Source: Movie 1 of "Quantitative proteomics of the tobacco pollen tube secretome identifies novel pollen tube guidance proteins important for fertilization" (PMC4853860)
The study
The authors catalogue proteins released by tobacco pollen tubes that have grown through the pistil, then tag some of them with fluorescent proteins to ask which route they take through the cell. One is NtPsCRP2, a small tobacco cysteine-rich protein with an N-terminal signal peptide, here made ectopically in Arabidopsis seedlings.

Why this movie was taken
It follows NtPsCRP2-GFP (green) live in root epidermal cells, according to the text and the matching figure at the root elongation zone. Red outlines are probably propidium iodide, which the paper uses on roots, but the caption does not say so. The plants are probably wild type with no drug; this is also not stated. Single confocal view, 20 frames, with no printed clock, scale bar or labels. The paper mentions live imaging at 16.7 and 2.7 s per frame; which applies here is unsure.

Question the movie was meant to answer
How do the NtPsCRP2-GFP-labelled structures in root epidermal cells behave over time, and where in the cells are they?

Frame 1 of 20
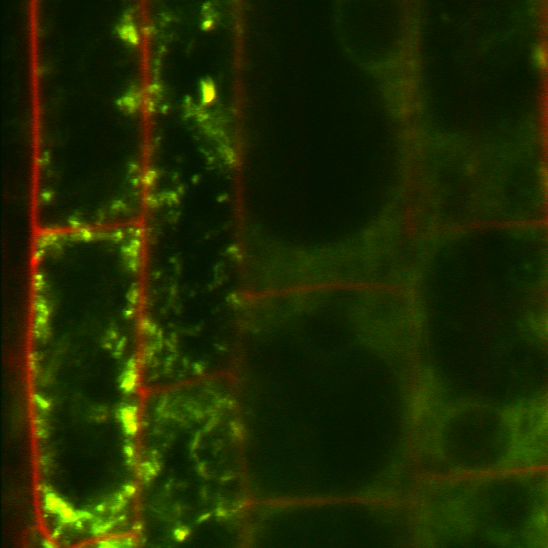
These are young Arabidopsis root cells, probably in the elongation zone, making a tobacco pollen-tube protein they would not normally contain. The N-terminal signal peptide should send NtPsCRP2-GFP into the ER. From there, a conventional secreted protein passes through the Golgi and post-Golgi vesicles to the plasma membrane, and cytoplasmic streaming along actin usually moves these organelles. The movie asks which compartments hold the protein and how they move.

At the start, NtPsCRP2-GFP is inside the cells and unevenly packaged. In the outermost file, a large vacuole, dark in the cell centre, presses the cytoplasm into a thin layer, so the labelled puncta and clumps line the side walls and gather at the cell ends. The neighbouring file carries finer grains, short rods and strand-like patches, probably ER with Golgi or vesicles, though no organelle marker confirms this. The brightest compact bodies could be organelle clusters or ER-derived bodies. The wider, presumably deeper cells show only faint, diffuse cytoplasmic signal, reflecting weaker expression, depth or autofluorescence.

The wall stain, probably propidium iodide, outlines the cells without filling them, suggesting intact membranes. No clear GFP layer lies in the walls, but acidic apoplast dims GFP, so secretion is not excluded. Motion cannot be judged yet.

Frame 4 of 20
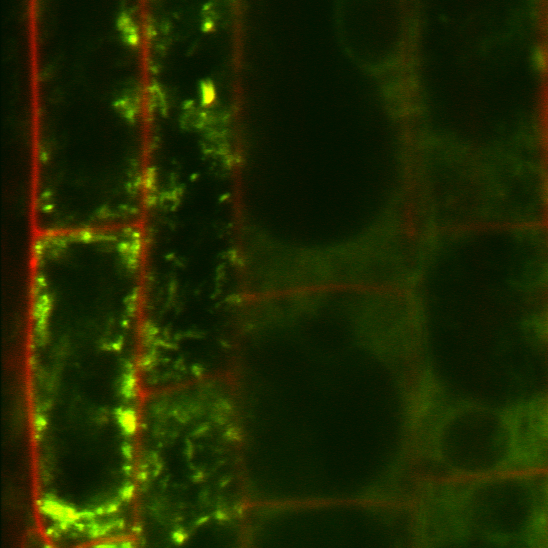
The cortical cytoplasm is being rearranged locally, with no common flow carrying the labelled structures along the cells. A few bodies do travel. In the cell above the outermost one, a bright NtPsCRP2-GFP punctum leaves the cross-wall and crosses to the outer side wall within three frame steps, nearly half a cell width, while another punctum on that wall stays put. In the outermost cell, a rod by the outer wall rounds up and slides along it toward the lower cell end by about a quarter of a cell width, slowing as it goes, and a loose group of puncta projecting from the inner side wall regroups into a short bent bar. In the neighbouring file, thin strands sharpen and change course, while a curved strand in the cell below breaks into shorter pieces.

These changes far exceed the slight drift of the walls. They fit ER tubules and small organelles such as Golgi being pulled by myosins along actin, though some strands may simply be crossing the focal plane. The brightest compact bodies and the mass at the cell end hardly move, so they are probably tethered or crowded in thicker cytoplasm. Without a known frame interval, I cannot give speeds. No GFP layer builds up in the walls, so these frames show intracellular movement but not secretion.

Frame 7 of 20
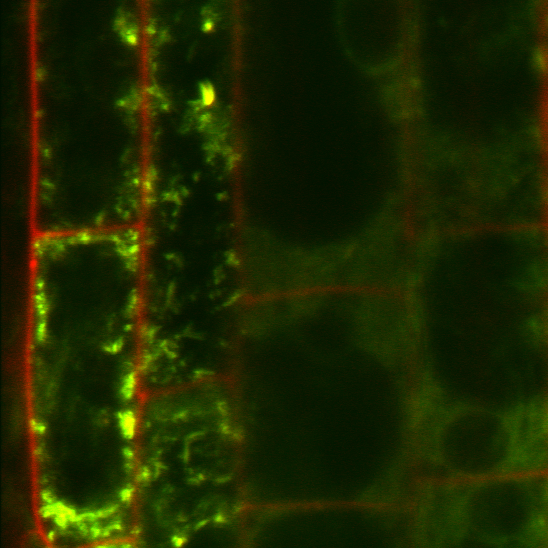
The NtPsCRP2-GFP compartment keeps remodelling in place: its pieces join, branch and separate within small territories, with little net travel along the cell. This is clearest in the neighbouring file. Just above a cross-wall, nearly parallel strands merge into a thicker branched piece, open into a small mesh, then become a branched patch again. In the cell below, the broken curved strand gives way to a longer, angular one beside other short segments, so the earlier breakage was not lasting fragmentation.

Branching and mesh formation favour ER tubules, which in other plant cells slide along actin and fuse through RHD3-type GTPases. Vesicles or Golgi bodies lined up closely could look similar at this resolution.

In the outermost cell, the bent bar tightens into a compact curve but stays near the inner wall, while the layer along the outer wall thins. The brightest bodies remain anchored, and the walls still show no growing GFP layer.

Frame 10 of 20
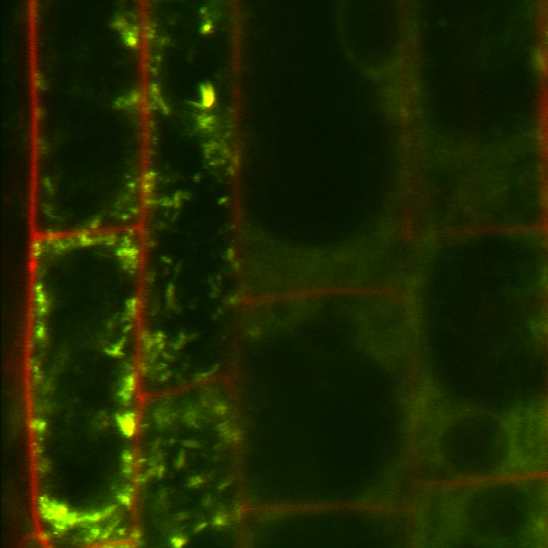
The labelled compartment keeps changing its connections while staying in its own territories. In the outermost cell, the compact curve gains a string of NtPsCRP2-GFP puncta that lines up toward the inner side wall, then becomes a nearly continuous branched strand. A membrane tubule may have extended or entered the focal plane there; vesicles gathering on an actin track could look the same.

The opposite happens in the lower cell of the neighbouring file. The angular strand promptly separates at its bend into two short rods, which then persist with little movement. This weakens the case for one continuous ER network in that plane: the rods could be tubules linked out of focus, or separate elongated organelles.

The signal along the outer wall becomes more beaded, and the bright body on the inner wall changes outline without leaving its place, which supports anchoring with local reshaping. The walls still gain no visible GFP layer.

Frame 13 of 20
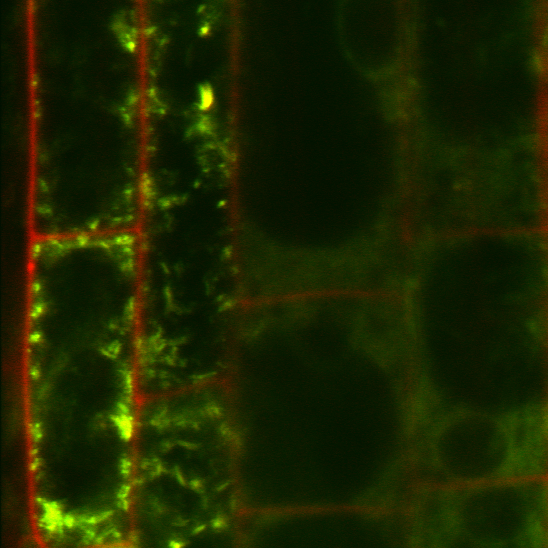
The labelled compartment now joins in some places and breaks into beads in others, and one of its largest bodies starts to come apart. Two bright bodies had lined the inner wall of the outermost cell. The upper one now thins into a beaded strip, and a piece of NtPsCRP2-GFP from its lower end moves along the wall until it nearly touches the lower body. The lower body sprouts short projections and keeps its place and size. Material is therefore probably passing between them, although slow tilting out of focus could account for part of the upper body's loss.

Above the neighbouring file's cross-wall, strands close into a small polygonal mesh that is gone by the next frame, leaving a branched patch. In the cell below, the short rods give way to longer, kinked strands. Such quick loop closure and rejoining fits ER tubules fusing and sliding, so it restores some weight to a network, although focal shifts could also reveal links.

In the outermost cell, the branched strand folds into a V and then a tiny near-closed loop, while its link toward the inner wall fades. Along the outer wall, the patchy layer resolves into separate, spaced puncta that hold their places over successive frames. These could be Golgi, ER-derived bodies or ER tubules cut in cross-section. The walls gain no clear GFP layer.

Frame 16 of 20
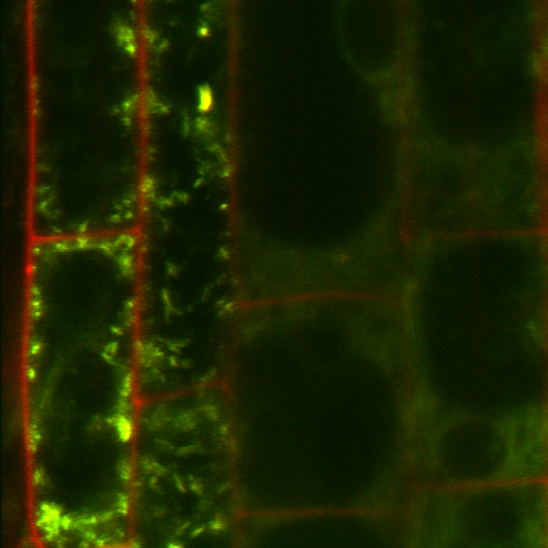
The labelled compartment keeps its broad layout while its fine links are remade, so local rearrangement still outweighs transport along the cell. In the outermost cell, a faint NtPsCRP2-GFP band now arches across the cell interior, from the outer cortical layer, over a rounded dark compartment, to the loop near the inner side wall. It is probably a thin cytoplasmic strand or sheet running between vacuole lobes, or around a nucleus, and it has brightened gradually, so either labelled cytoplasm is moving into it or it is coming into focus.

Where this band meets the inner side, the tiny loop squeezes into a compact clump, then reopens as a clearer ring, with beads lying between it and the side wall. The ring's return at the same site suggests a flexible structure held where the crossing cytoplasm joins the side layer, plausibly an ER tubule loop.

In the neighbouring file, the branched patch above the cross-wall spreads long arms, then its outer part separates into short pieces. A fork farther above, present since the start, sharpens and its stem begins to tilt, which favours a real branch over chance overlap. Below the cross-wall, the long kinked strands again give way to rods.

The outer-wall puncta largely keep their spacing, and the lower bright body changes its projections without moving. Both seem more strongly held than the thin strands. No clear GFP layer appears in the walls.

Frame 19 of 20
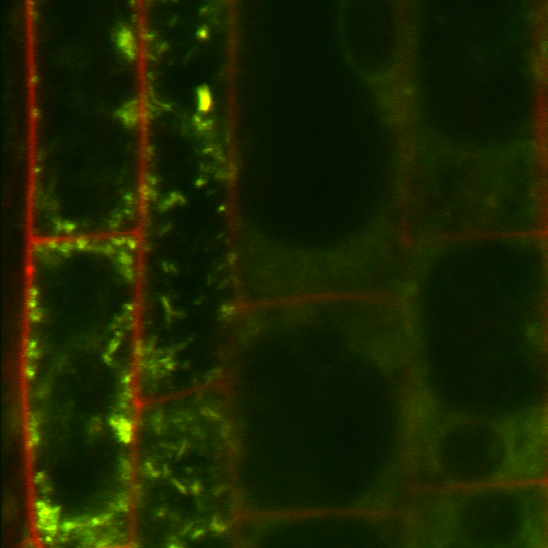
The labelled compartment is pulled out into longer pieces at some sites while staying fixed at others. In the outermost cell, the ring collapses into a bent clump, breaks into beads and a short rod, then realigns as a nearly continuous, hooked strand reaching the inner side wall. This sequence fits an ER tubule being drawn along actin, or small organelles lining up on the same track. A loop tilting through focus could explain part of it. The faint band arching over the rounded dark compartment keeps brightening and still ends at this site.

In the cell above, two pools of NtPsCRP2-GFP converge: clusters near the outer corner spread toward the cross-wall along the vacuole's edge, while a short rod already standing on the cross-wall shifts toward that corner, and together they form a clump. Movement in both directions over so short a stretch argues against one-way streaming; separate myosin-driven pulls are more likely.

In the neighbouring file, the fork's junction stays in place, but its stem tilts and one arm lengthens, so it is a persistent branch that is still being remodelled. A thin strand begins to cross from the wall shared with the outermost cell toward the patch below the brightest body. Along the outer wall the puncta mostly stay put, and the lower bright body remains, while the upper one is reduced to a few weak beads. The walls still gain no clear GFP layer, so the visible pool remains intracellular, with secretion unresolved.

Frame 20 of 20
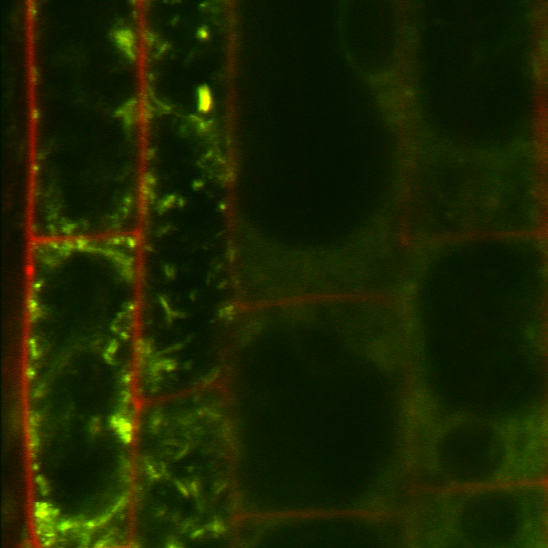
The labelled compartment finishes as it began, mobile locally and anchored overall. In the outermost cell, the hooked strand parts into a curved, beaded piece beside the inner side wall and a short, bent bar, so its alignment was brief. At both ends of this cell, the clumpy NtPsCRP2-GFP signal draws out into smoother bands following the vacuole's edge. In the neighbouring file, the thin strand crossing from the wall shared with the outermost cell now joins the patch below the brightest body. Such continuous forms favour ER over separate vesicles, though small focal shifts could also reveal them.

Along the outer wall, some beads regroup into a short rod and a punctum appears farther up, so these puncta are held loosely rather than fixed. The clump above the cross-wall loosens, so its gathering did not become sustained transport.

The fork and the lower bright body persist. The walls gain no clear GFP layer. Most visible NtPsCRP2-GFP therefore lies in dynamic peripheral cytoplasm, probably largely ER; identifying it needs organelle markers, and secretion remains unresolved.

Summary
NtPsCRP2-GFP enters Arabidopsis root cells through a plant secretory system it does not normally use. Its signal peptide should direct it into the ER, and Golgi and vesicles would conventionally carry it outward. Large vacuoles confine most of the labelled compartment to peripheral cytoplasm and the cell ends.

No clock is shown: 20 frames would span about 51 s at 2.7 s per frame or 5.3 min at 16.7 s.

From frames 1 to 7, loose puncta in the outermost cell gathered into a bent bar, a rod slid along the outer wall and slowed to a stop, and strands next door joined and branched. Through frame 13, strands closed into short-lived meshes and loops, the outer-wall layer became beaded, and the upper of two bright inner-wall bodies thinned out. By frame 16 a small ring had reopened where a faint band arched across the cell interior; at frame 20 the ring was a bent bar, the band was brighter, and end clumps had smoothed into bands along the vacuole. A fork in the neighbouring file lasted from first frame to last. Remodelling was local, probably through actin and myosin, with little net transport. Focal shifts may explain some changes.

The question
The movie answers this partly. NtPsCRP2-GFP labels puncta, rods and branched strands inside the cells, along side walls, cross-walls and vacuole margins (frames 1, 7, 13, 16, 20). The fine structures join, separate and bend within small territories, while a large bright body and a fork stay in place. Directed movements are brief: a punctum crosses nearly half a cell width and a rod slides along the outer wall (both frames 1–4), and clusters and a rod converge above a cross-wall (frames 16–19). Branches, meshes and continuous bands favour ER, but Golgi or vesicles may account for some puncta, and the separate rods could be ER bodies, which Arabidopsis root epidermis makes constitutively (PMC3947992). No organelle marker or scale bar decides between these. No clear GFP layer appears in the walls, although acidic apoplast could hide secreted GFP. The secretion route and true speeds remain unanswered.

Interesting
1. Two bright bodies line the outermost cell's inner wall at the start. After allowing for bleaching, the upper one's bright area halves by frame 10 of its original measure plus a further loss, to about a third by frame 13 and an eighth by frame 20, while the lower one stays the same size. In frames 11–13 a piece of the upper body moves down to the lower one. They may exchange protein, or the upper may also be leaving focus (moderate confidence). Fast z-stacks with photoactivatable NtPsCRP2 would distinguish these.

2. In the neighbouring file, a fork keeps its junction in all 20 frames while its stem tilts, one arm lengthens and nearby strands rearrange. It could be an ER junction held at a plasma-membrane contact site. Persistence is fairly certain, the cause is not. Co-image an ER marker with VAP27 or NET3C, and depolymerise actin.

3. In the outermost cell, the faint band arching over a rounded dark compartment roughly doubles in contrast between frames 1 and 20; in a wider cell a faint rim also surrounds a round body. A nuclear envelope would support ER entry, but a vacuole lobe is equally possible, and the wider cells' signal may be autofluorescence (low confidence). Compare untransformed roots, and add nuclear and tonoplast markers.

